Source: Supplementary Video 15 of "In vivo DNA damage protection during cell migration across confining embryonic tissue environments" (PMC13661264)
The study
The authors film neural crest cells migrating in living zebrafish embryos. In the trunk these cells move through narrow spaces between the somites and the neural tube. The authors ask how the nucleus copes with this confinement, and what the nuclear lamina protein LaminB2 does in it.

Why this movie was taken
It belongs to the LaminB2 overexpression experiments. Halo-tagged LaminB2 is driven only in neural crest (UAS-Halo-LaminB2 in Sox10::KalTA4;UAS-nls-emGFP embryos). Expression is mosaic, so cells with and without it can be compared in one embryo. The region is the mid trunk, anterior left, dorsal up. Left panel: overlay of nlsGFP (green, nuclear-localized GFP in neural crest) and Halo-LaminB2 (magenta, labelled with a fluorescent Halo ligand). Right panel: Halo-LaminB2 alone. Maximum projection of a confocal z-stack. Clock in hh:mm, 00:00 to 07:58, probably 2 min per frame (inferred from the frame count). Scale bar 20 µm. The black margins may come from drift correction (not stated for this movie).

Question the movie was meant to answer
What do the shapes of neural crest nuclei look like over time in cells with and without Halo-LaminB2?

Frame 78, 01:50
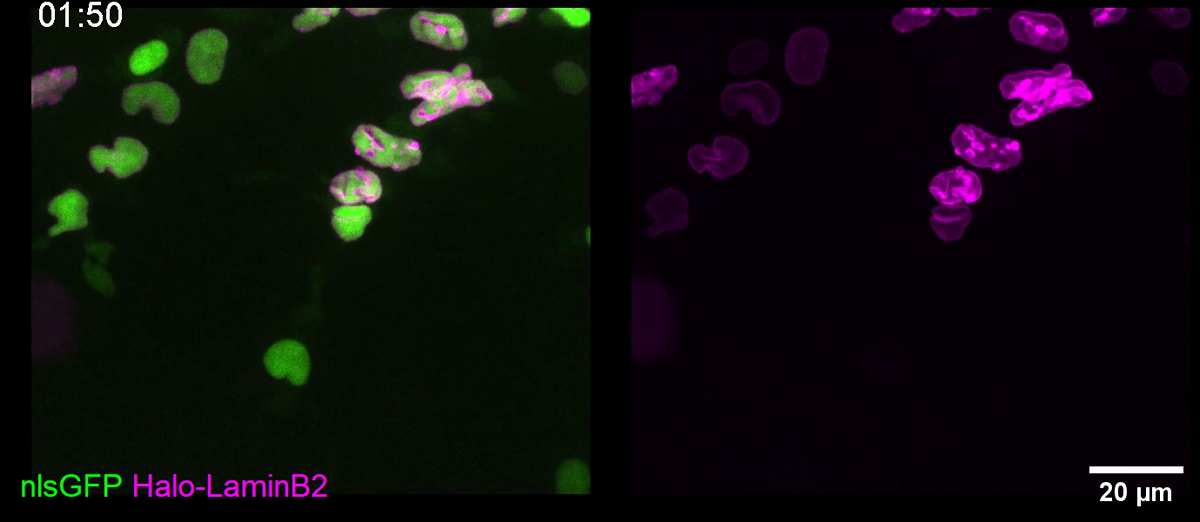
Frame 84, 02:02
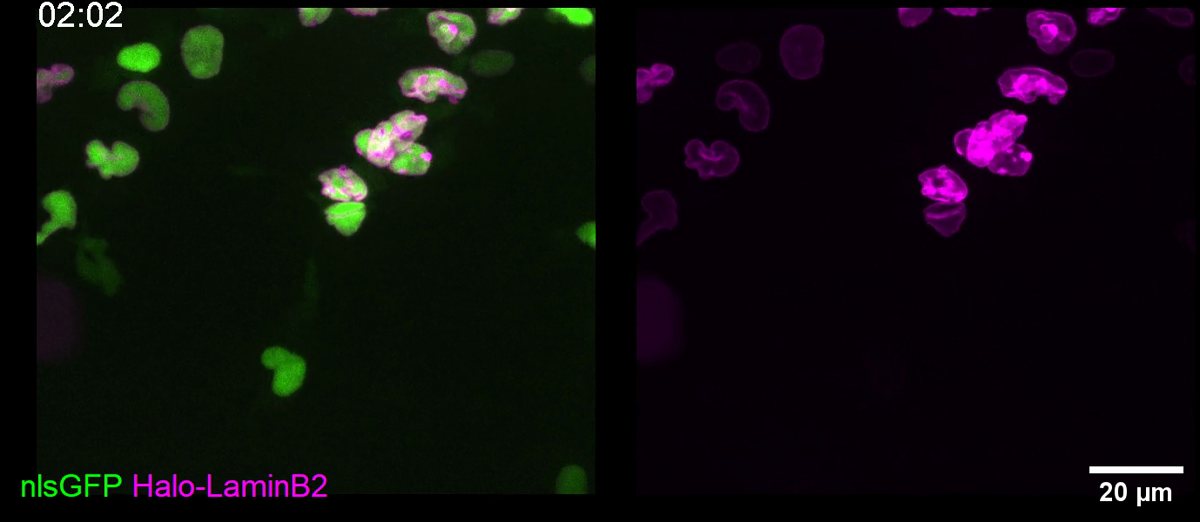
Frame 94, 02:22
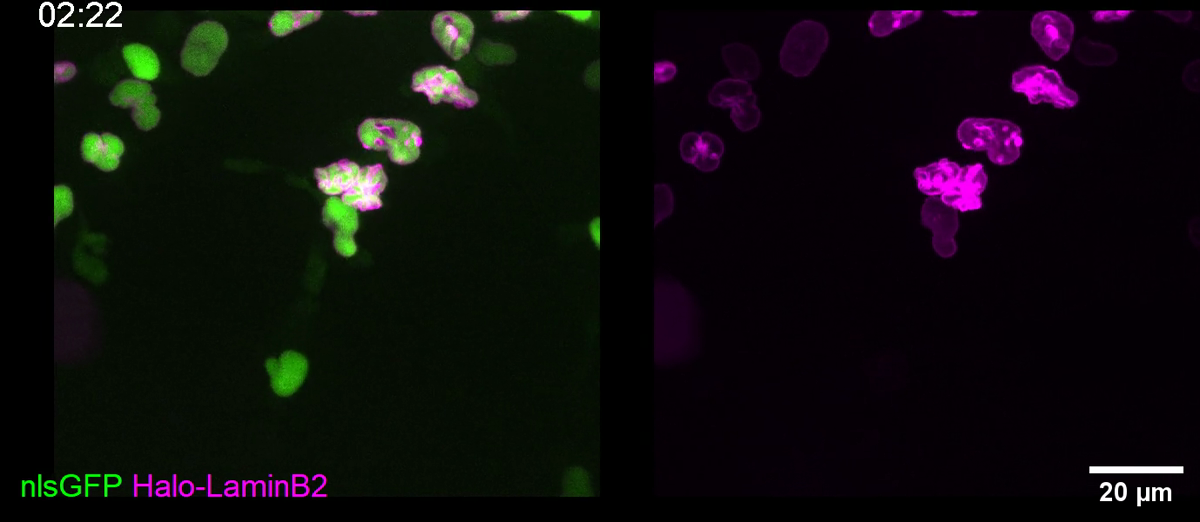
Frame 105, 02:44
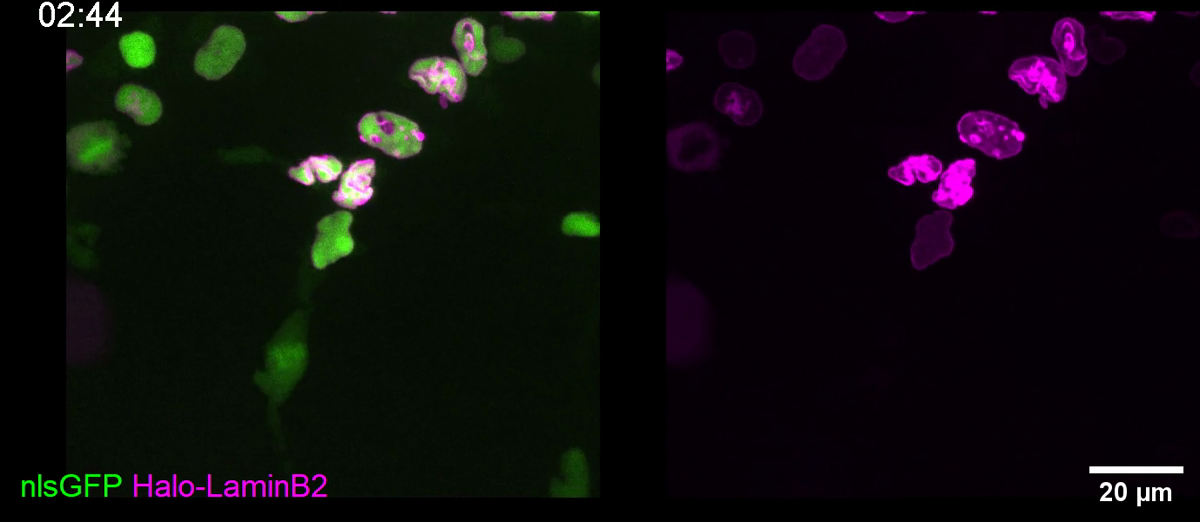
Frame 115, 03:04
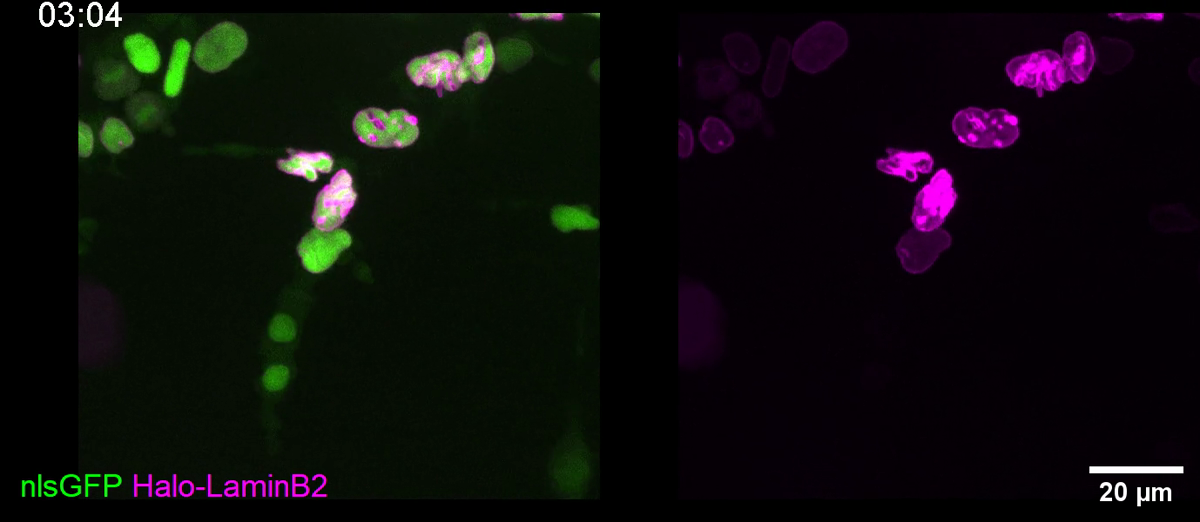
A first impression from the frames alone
The leader divides while staying elongated along its path, unlike the rounder dividing cells elsewhere. Seen: after nlsGFP release at 02:36-02:40 the reporter fills a spindle-shaped body with drawn-out front and rear ends. At 02:56 the body is ragged and scalloped around two chromosome masses, and both daughters form along the migration path. The anterior-file cell dividing at 02:42-02:44 is much broader and rounder. Inference: a cell in a narrow gap may be unable to round, or may keep its processes so that the front stays anchored and spindle direction follows cell shape. The freed nlsGFP works here as an accidental cytoplasm marker.

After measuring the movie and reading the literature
Leading neural crest cell divides without rounding up
One neural crest cell at the front of its stream stayed spindle-shaped and kept its front and rear extensions while dividing, whereas one measured dividing cell in another stream of the same embryo was round; this way of dividing has already been published for such leader cells.

Most animal cells round up to divide. In this movie, one leader of one keeps a spindle shape instead. The decisive tests (membrane label, gap width, spindle label, widening the gap) cannot be run on this cell, so cause is untested.

What is seen: at 02:38 nuclear GFP floods the cytoplasm and reveals a spindle with a tapered rear and a thin beaded front process. The shape holds for about 16 minutes (frames 102-110); the chromatin then separates along the long axis, leaving one daughter ahead of the other. At a mid threshold the aspect ratio is 1.89-2.19, against 1.03-1.15 for the one other division that could be measured, a cell of similar projected area in the anterior file. That round cell keeps short spikes and carries Halo-LaminB2 while the leader does not, so the comparison is confounded.

Other movies weaken any strict rule. Of four further front-cell divisions, all keep at least one process, but only two are clearly non-round: a membrane-labelled cell (1.6-1.8, partly shortened from 1.75-2.3) and a control-morpholino cell (1.4-1.8). One is undecided because a neighbour merges with it, and one, in the LaminB2 knockdown, is nearly round (1.04-1.20). Two non-front control cells also keep processes at first; one rounds to 1.1-1.2 before anaphase. The difference between leaders and others is at most one of degree in these films.

The interpretation is partly supported. Division along the long axis with processes kept fits the images. A narrow gap as the cause is not shown: the gap the authors measured is roughly along the line of sight, so it should flatten rather than lengthen the projected cell (inference), and the leader's nucleus was nearly round about an hour before division (1.03-1.10). Anchoring of the front and control of spindle direction by shape are untested. LaminB2 level is an unlikely cause, since the knockdown cell is the round one, but with one cell per condition it is not excluded.

The source text uses divisions to validate the GFP reporter and as a tracking rule. Its main and extended figures were not available to view; Supplementary Figs 1-2 and two peer-review pages show nothing on division.

The finding is already published. PMC7619237 reports that protrusive trunk neural crest leaders divide isomorphically, keeping interphase shape, with measurements and links to unequal daughters. The axis and front-rear daughters were reported earlier. The only departure, a larger rear daughter against the published front bias, rests on one projected cell and fades in nuclear area by frame 140. This is a good example of a known behaviour.

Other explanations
1. A narrow gap prevents rounding (the first reader's version): about 25% as a main contributor; may act together with the above. For: gaps in the tNC path are very narrow (source paper); adhesion and/or confinement hinder rounding in PMC7619237. Against: the measured gap is mediolateral, roughly along the viewing axis, so it should flatten a cell in depth rather than lengthen it in the image (inference); the leader nucleus was nearly round at frames 63-71; one front cell elsewhere is nearly round. Gap width not measured.
2. LaminB2 level: about 5%. For: the round cell is positive, the leader negative. Against: in Video 14 the depleted front cell is the round one and the control the elongated one. 1 cell per condition, so not excluded.
3. Neighbour overlap: about 3%. Against: waist between the cells, consistent outline for nine frames. A related caveat: the round anterior cell could be an elongated cell seen end-on; not testable in a projection.

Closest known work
PMC7619237 (Interphase cell morphology defines the mode, symmetry, and outcome of mitosis; Science; opened): nearest. Same cell type and same result: protrusive trunk neural crest leaders adopt isomorphic divisions, with membrane-labelled images, aspect ratios, front retraction and n = 17 tNC. What is left as new: nothing of substance, only the reporter and the LaminB2-mosaic setting.
PMC4893160 (Richardson 2016; opened): leaders stall, then preferentially divide perpendicular to migration; given front and rear daughters, I read this as the cleavage plane, matching this movie.
PMC9214262 (Alhashem 2022; opened): leaders give distal and proximal daughters, the distal about 30% larger.
PMC9129880 (Alhashem 2022, eLife; opened): most leaders divide during migration, most followers before it.
PMC4872764 (elongated mitosis in 3D collagen predicts division axis; abstract opening only).

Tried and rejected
Neighbour overlap (rejected: waist, stable outline). LaminB2 level (not favoured, not excluded). A strict leader/non-leader rule (rejected: 1 of 4 further front cells nearly round; two non-front control cells keep processes). Measuring more round cells in the main movie (masks merge from frame 106 at the low threshold). Video 3 left front cell and Video 14 control follower AR (masks merge with neighbours; not used as evidence). Larger rear daughter as a claim (too weak).

